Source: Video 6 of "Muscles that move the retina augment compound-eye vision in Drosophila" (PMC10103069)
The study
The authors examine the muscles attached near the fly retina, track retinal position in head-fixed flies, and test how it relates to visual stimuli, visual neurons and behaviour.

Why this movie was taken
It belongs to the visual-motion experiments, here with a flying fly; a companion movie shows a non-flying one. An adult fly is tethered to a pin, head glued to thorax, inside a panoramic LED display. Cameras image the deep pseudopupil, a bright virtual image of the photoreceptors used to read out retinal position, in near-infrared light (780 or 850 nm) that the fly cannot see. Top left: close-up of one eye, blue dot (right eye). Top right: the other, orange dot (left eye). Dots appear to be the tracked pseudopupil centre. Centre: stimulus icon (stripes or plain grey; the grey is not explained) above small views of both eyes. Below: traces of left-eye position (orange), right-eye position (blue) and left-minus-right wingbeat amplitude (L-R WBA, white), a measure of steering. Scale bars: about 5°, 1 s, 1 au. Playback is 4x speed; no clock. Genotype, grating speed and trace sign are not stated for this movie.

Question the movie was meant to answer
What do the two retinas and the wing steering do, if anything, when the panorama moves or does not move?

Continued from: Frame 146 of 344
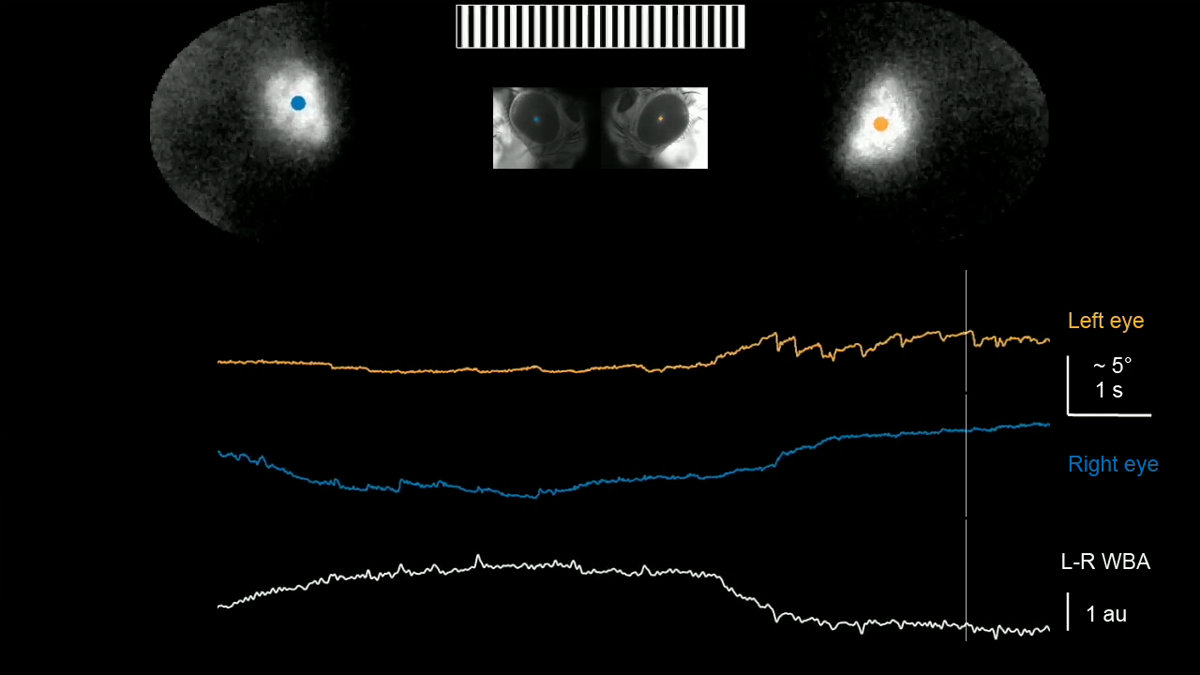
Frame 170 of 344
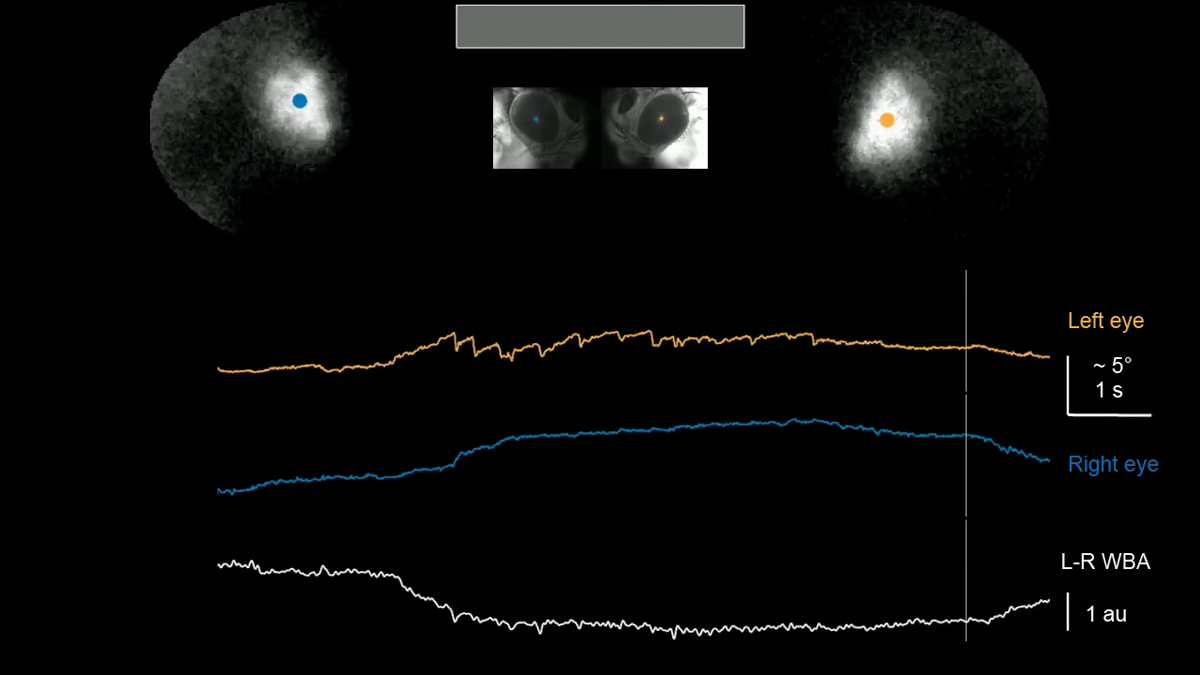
The left retina's resets shrink as the motion drive ends, and both retinas then relax only part of the way. While stripes remain, the left makes one more reset of about 1°, then hovers with smaller twitches. The right creeps another 0.9° or so away from its midline, so its earlier slowing was not a hard range limit. A left step of about 0.7° falls at the switch to grey, and only one slip of about 0.3° follows, suggesting that full-sized resets are favoured by active tracking.

In grey, both retinas retreat by about 1° and flatten, well short of where this epoch began: about 1.5° for the left, over 3° for the right. This weakens simple recoil to one resting position; residual muscle tone or slow viscoelastic tissue could leave a memory of the last pull. Wingbeat difference drifts back only about 0.2 au, so steering also persists.

Past the time line, the right retina and wings reverse strongly, the left more weakly, repeating the direction-dependent asymmetry.

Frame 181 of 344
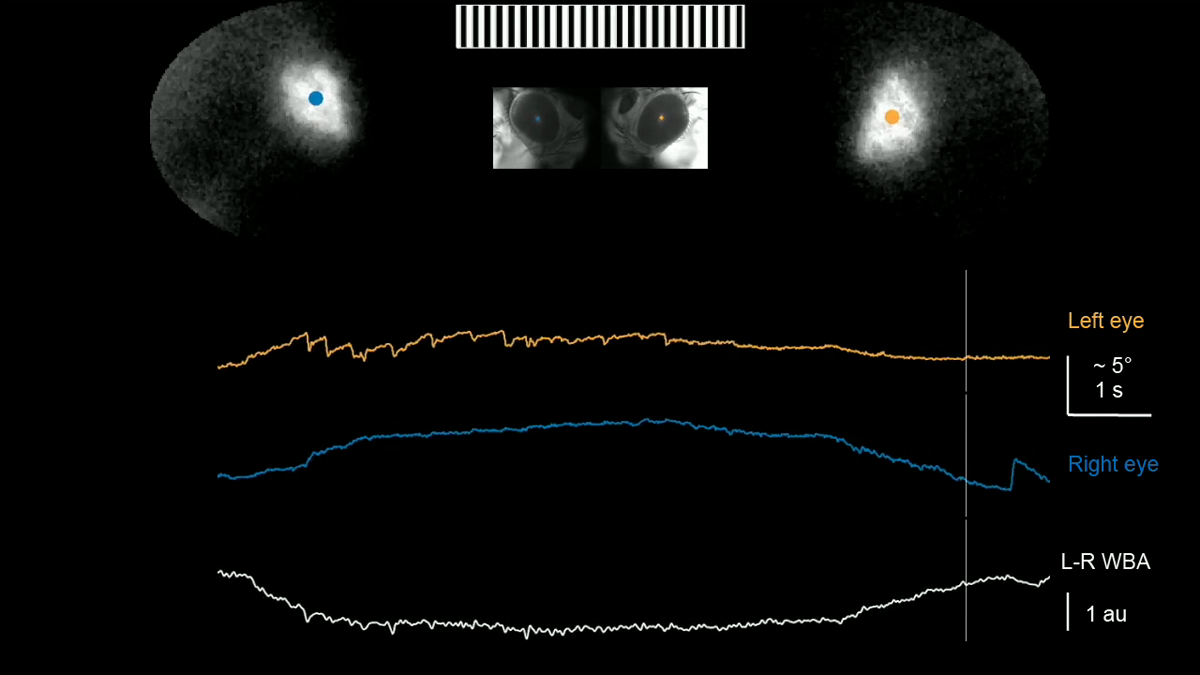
The returning motion drive pulls the right retina through nearly its whole previous excursion while the left responds briefly and stops. In about 1.5 s of stripes, drifting opposite to the last epoch, the right pseudopupil slides almost 4° toward the midline at a fairly steady rate. The left moves only about 1° away from it, nearly all within the first 0.8 s, then sits flat.

That left plateau is about 1° short of the baseline it held before the previous epoch. The starting-position explanation for its weak response is therefore less likely; direction-dependent gain fits better. The right took nearly 3 s, helped by one jump, to cover a similar distance away from the midline, so each retina tracks faster toward the midline. If the icon shares the frontal camera view, that is front-to-back motion for the eye concerned. One guess is that front-to-back motion gives each eye's two muscles the stronger drive.

Wingbeat difference climbs almost linearly by about 1 au, continuing after the left eye stops. Just past the time line, the right retina snaps back about 2.5° with no left-eye step, favouring a one-eyed reset; a small wingbeat dip follows.

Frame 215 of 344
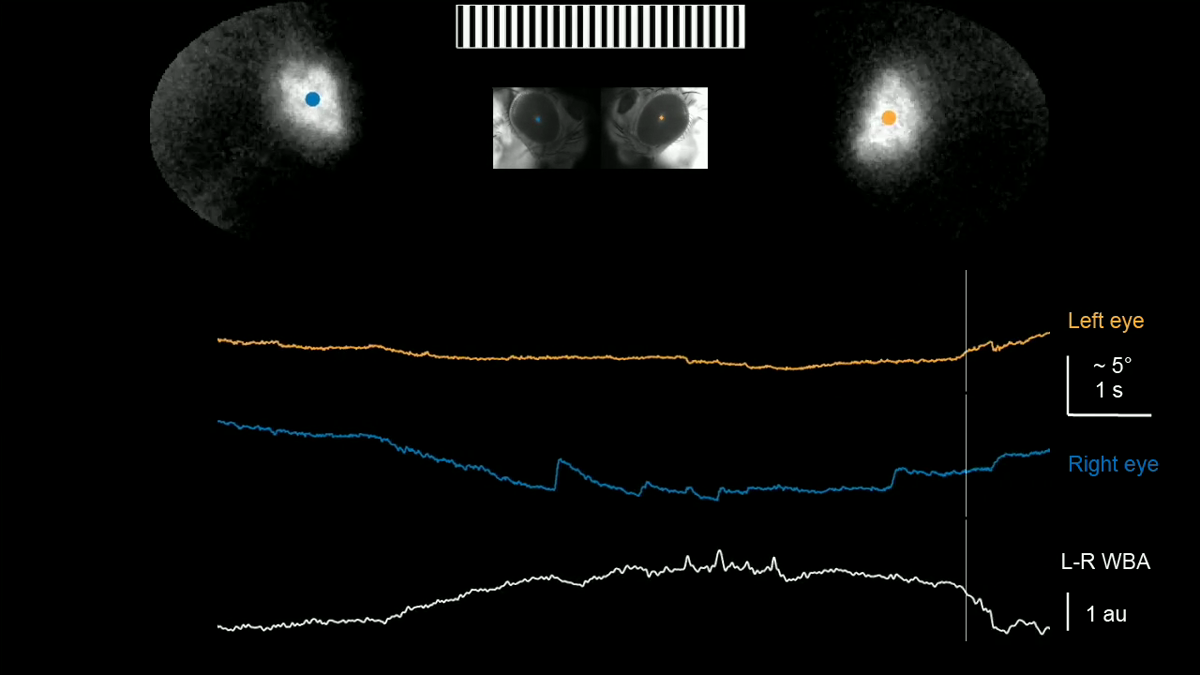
As the stripes keep drifting, the right retina settles into a tracking-and-reset cycle that resembles the left eye's in the opposite epochs, so sawtooth resets belong to whichever retina is led toward the midline. After its 2.5° snap it slides back about 3° in a second, then makes three smaller resets of roughly 0.5–1°.

One of these resets coincides with a small left step away from the midline and a brief wingbeat rise, the mirror image of the earlier shared events. The next also has a wingbeat spike, but no clear left step. Shared outward commands are therefore less exceptional than I suggested.

In grey, the right retina barely recoils, then jumps about 1.5° away from the midline, apparently before stripes return. This weakens my claim that fast steps need active tracking. The left creeps about 0.8° toward its midline, while steering loses only about 0.3 au.

Stripes are now back: the left starts toward the midline and wingbeat difference falls. Just past the time line, a left reset, right jump and steep wingbeat fall coincide again.

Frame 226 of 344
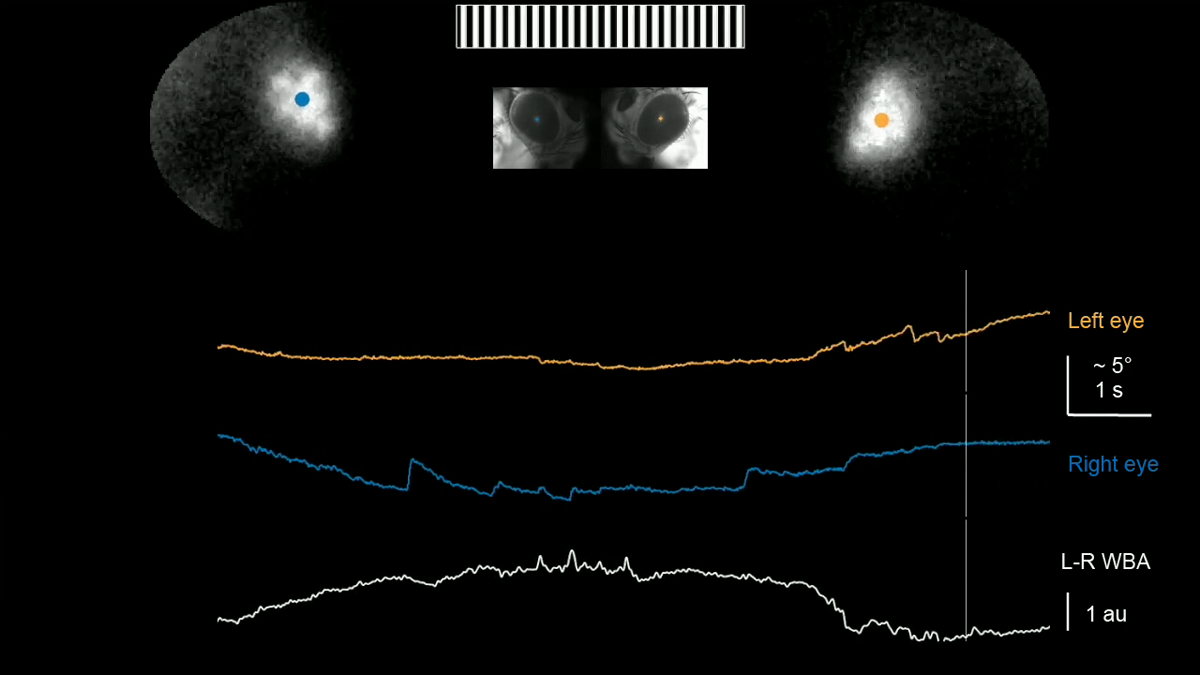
The left retina is again pursuing the motion and resetting, while the right makes one jump, glides and stalls. Over about 1.8 s of stripes the left pseudopupil gains only about 1.7° toward the midline, because three resets of roughly 0.6°, 1.4° and 0.8° interrupt it; its summed slow travel is over 4°. The right moves about 2.4° away from its midline, but nearly half comes from the jump at the first left reset. Net displacement therefore hides the stronger slow drive to the left eye.

At that first reset wingbeat difference also falls steeply, completing most of its 1.2 au shift within 0.4 s. The later left resets lack right-eye jumps, so fast coupling is again optional, perhaps most likely while a turn is being started.

The right's plateau lies nearly 2° short of a position it held earlier in the record, which argues against a range limit and favours weak drive balanced by elastic load. Past the time line, the left keeps climbing without a reset.

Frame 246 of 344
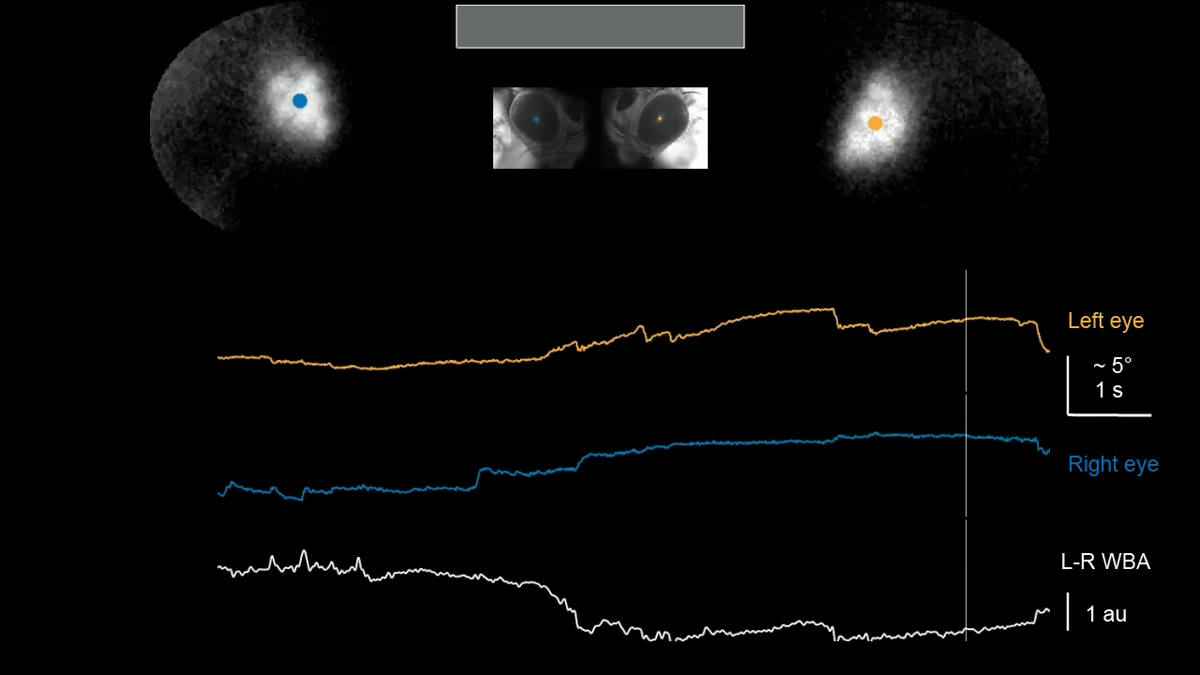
The left retina tracks farther before letting go, and its reset again comes with a motor event in the other eye and the wings. Under stripes, its pseudopupil slides about 2° toward the midline over 1.6 s, slowing to a plateau about 1.4° beyond where it last made a large reset. Resets are therefore unlikely to be triggered at one fixed retinal position. It then snaps back about 1.5°, while the right starts a small outward step and wingbeat difference drops at least 0.4 au, cancelling a slow 0.3 au relaxation. A second left reset of about 0.7° follows 0.4 s later with only a slight right step and no lasting wing change, so the two resets are not equally coupled to steering.

The first reset falls late in the epoch, so my guess that coupling favours the start of a turn looks too narrow; a shared command may also renew a fading turn.

The left then resumes creeping through the switch to grey, without immediate recoil. About 0.9 s past the time line, it drops about 2.5°, the right moves toward its midline and wingbeat difference rises. If grey still holds then, this conjugate shift is probably internally generated.

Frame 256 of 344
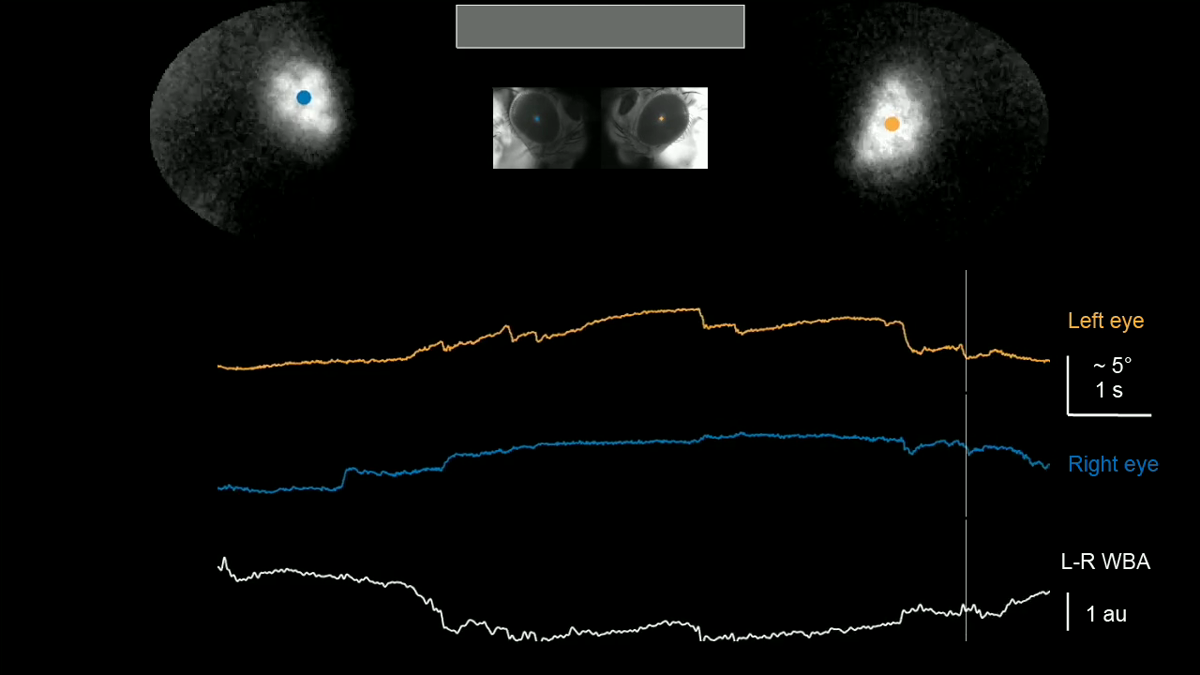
The fly makes a fast, paired retinal shift while the panorama stays grey, so this movement was probably generated internally, as I suspected. After about 0.8 s of near-stillness, the left pseudopupil swings about 2.5° away from the midline within roughly 0.2 s, while the right steps about 1° toward its midline and wingbeat difference rises about 0.3 au. The right soon recovers most of its step, but the left stays displaced. About 0.7 s later both retinas take a second step of around 1° in the same conjugate sense.

Unlike the earlier shared resets, which moved both pseudopupils outward, these steps rotate both lines of sight the same way, opposite to the last tracking. The fly is probably partly cancelling its previous turn. The left's decelerating swing could be sudden muscle release with elastic recoil, but the right's opposite-sided, transient step favours a coordinated command.

Just past the time line, the right moves farther toward the midline and wingbeat difference climbs, perhaps the next motion epoch.

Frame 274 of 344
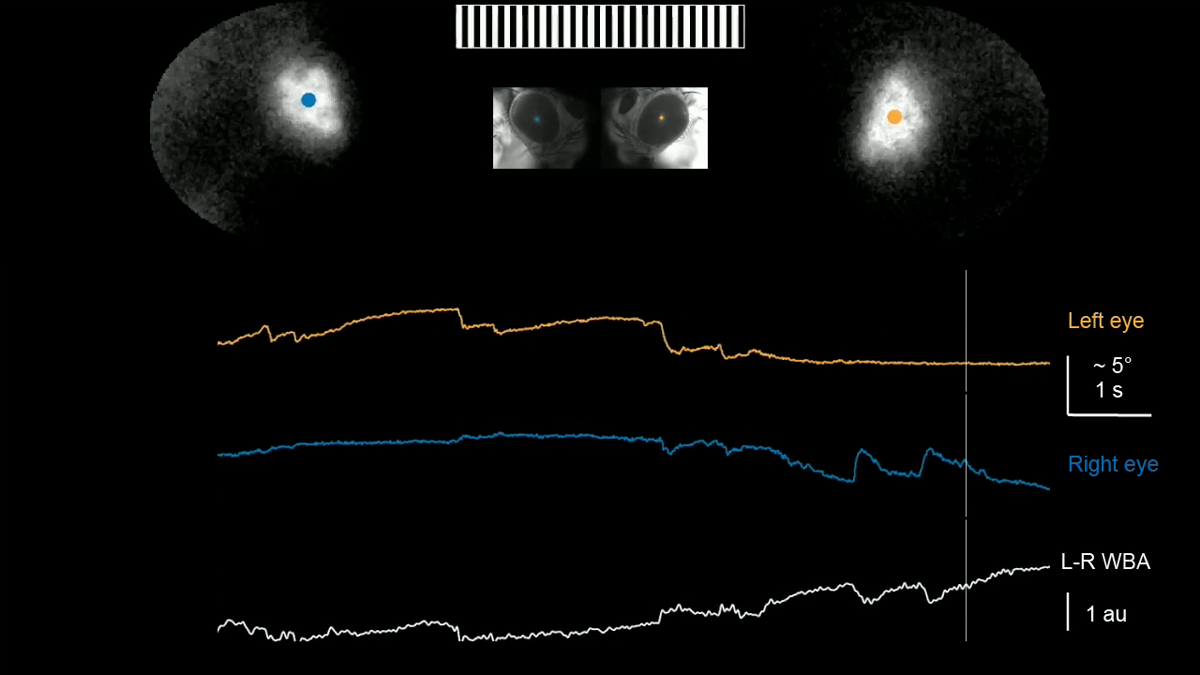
The restored stripes again drive the right retina and the wings, confirming that the shifts foreseen last time belong to a new motion epoch. The right pseudopupil slides about 2.6° toward the midline in roughly a second, while wingbeat difference climbs about 0.9 au. The left moves only about 1° away from its midline, then stays remarkably still, back near the baseline it held before its last excursion.

The right retina then snaps back about 2.5° and, 0.8 s later, a little over 2°, sliding inward after each. Neither reset has a left-eye step, but both coincide with a wingbeat dip of about 0.5 au that soon recovers. These dips oppose the ongoing turn, unlike the earlier shared events that reinforced it. Self-generated image motion is an unlikely cause, since a backward retinal snap should add slip in the stimulus direction. More likely, a brief interruption or counter-command reaches both the right-eye muscles and steering. Fast coupling between eyes and wings therefore appears to come in at least two forms.

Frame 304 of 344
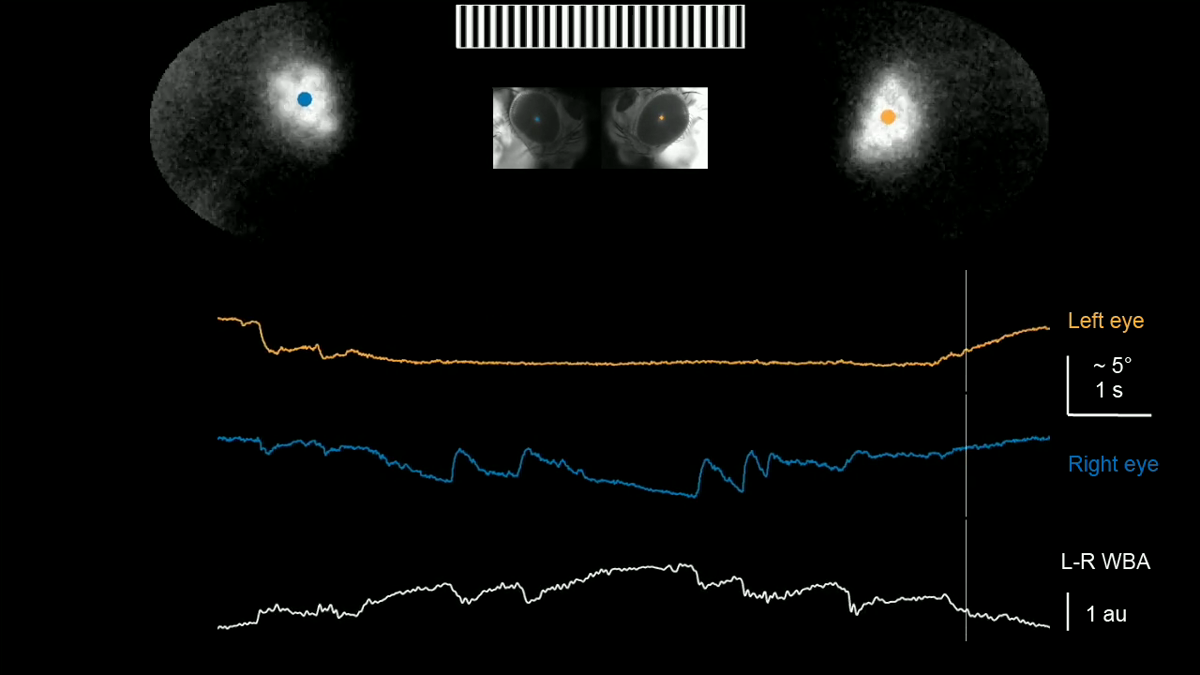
The right retina cycles faster between pursuit and reset, and the wings begin abandoning their turn before the stripes disappear. After sliding about 3° toward the midline, its pseudopupil makes three resets of roughly 2–3° in under 1 s, with steeper slides between them. The left stays flat throughout, so these are one-eyed. They start from different positions but land within about 1° of each other, near the later grey plateau. That suggests brief muscle release and recoil toward a set point, although an antagonist muscle could do the same.

The first two resets coincide with wingbeat drops totalling about 0.9 au that do not fully recover, so the recovering dips I described last time are not the rule.

During grey, the right first creeps inward again, by about 1°, while wingbeat difference climbs about 0.35 au, as if the previous tracking briefly continued without a pattern. It then steps about 1.4° outward as wingbeat difference falls sharply and partly recovers, probably an internally generated command. Returning stripes, drifting the other way, move the left about 1° toward its midline, the right slightly outward, and wingbeat difference down, repeating the left-favouring response.

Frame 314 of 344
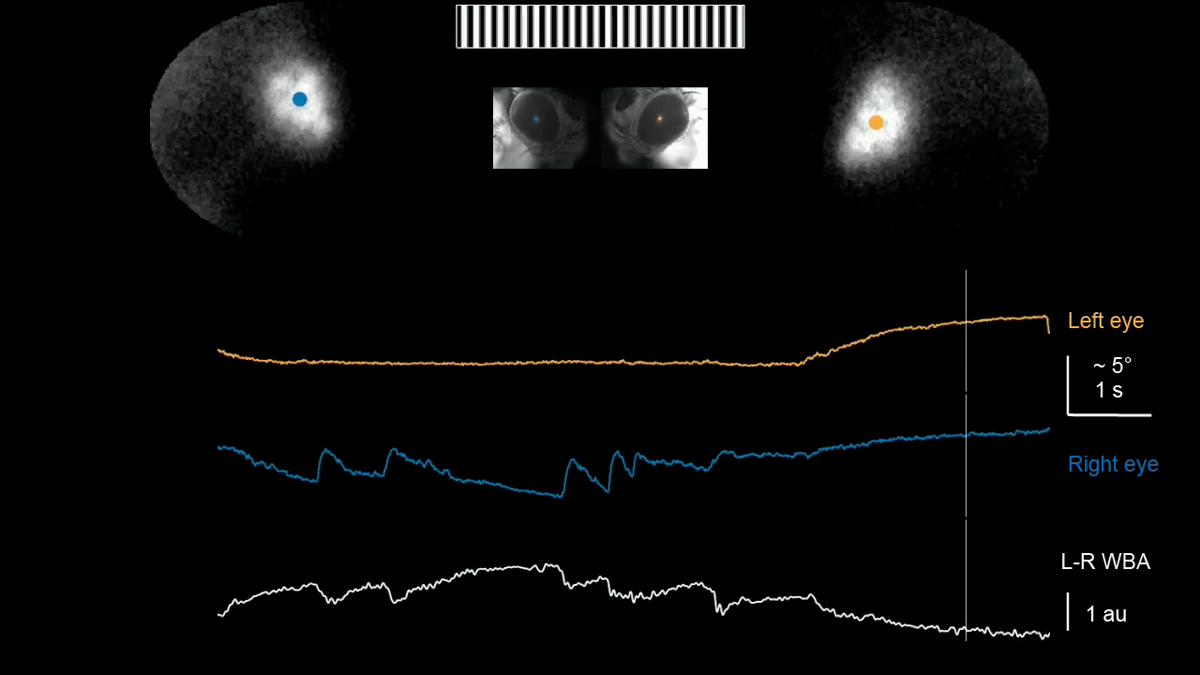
Both retinas and the wings follow the restored stripes smoothly, with no clear reset so far, so the slow visual drive can be seen almost alone. Over about 1.6 s the left pseudopupil moves roughly 2.4° toward the midline, and downward by nearly half as much, so this pursuit is oblique. The right moves about 1.1° away from its midline. This 2:1 ratio, with no jumps to confuse it, supports stronger pursuit in the left eye for this direction.

The left retina covers most of its distance in the first 0.7 s, then slows to a creep, probably as muscle force approaches balance with elastic load. Wingbeat difference falls gradually by about 0.5 au and nearly levels off, without the steep drop that accompanied an earlier reset at turn onset. A turn can therefore build without that fast shared command.

About 1 s past the time line, the left snaps back at least 1.3°. Slower pursuit may have delayed this reset compared with the earlier sawtooth.

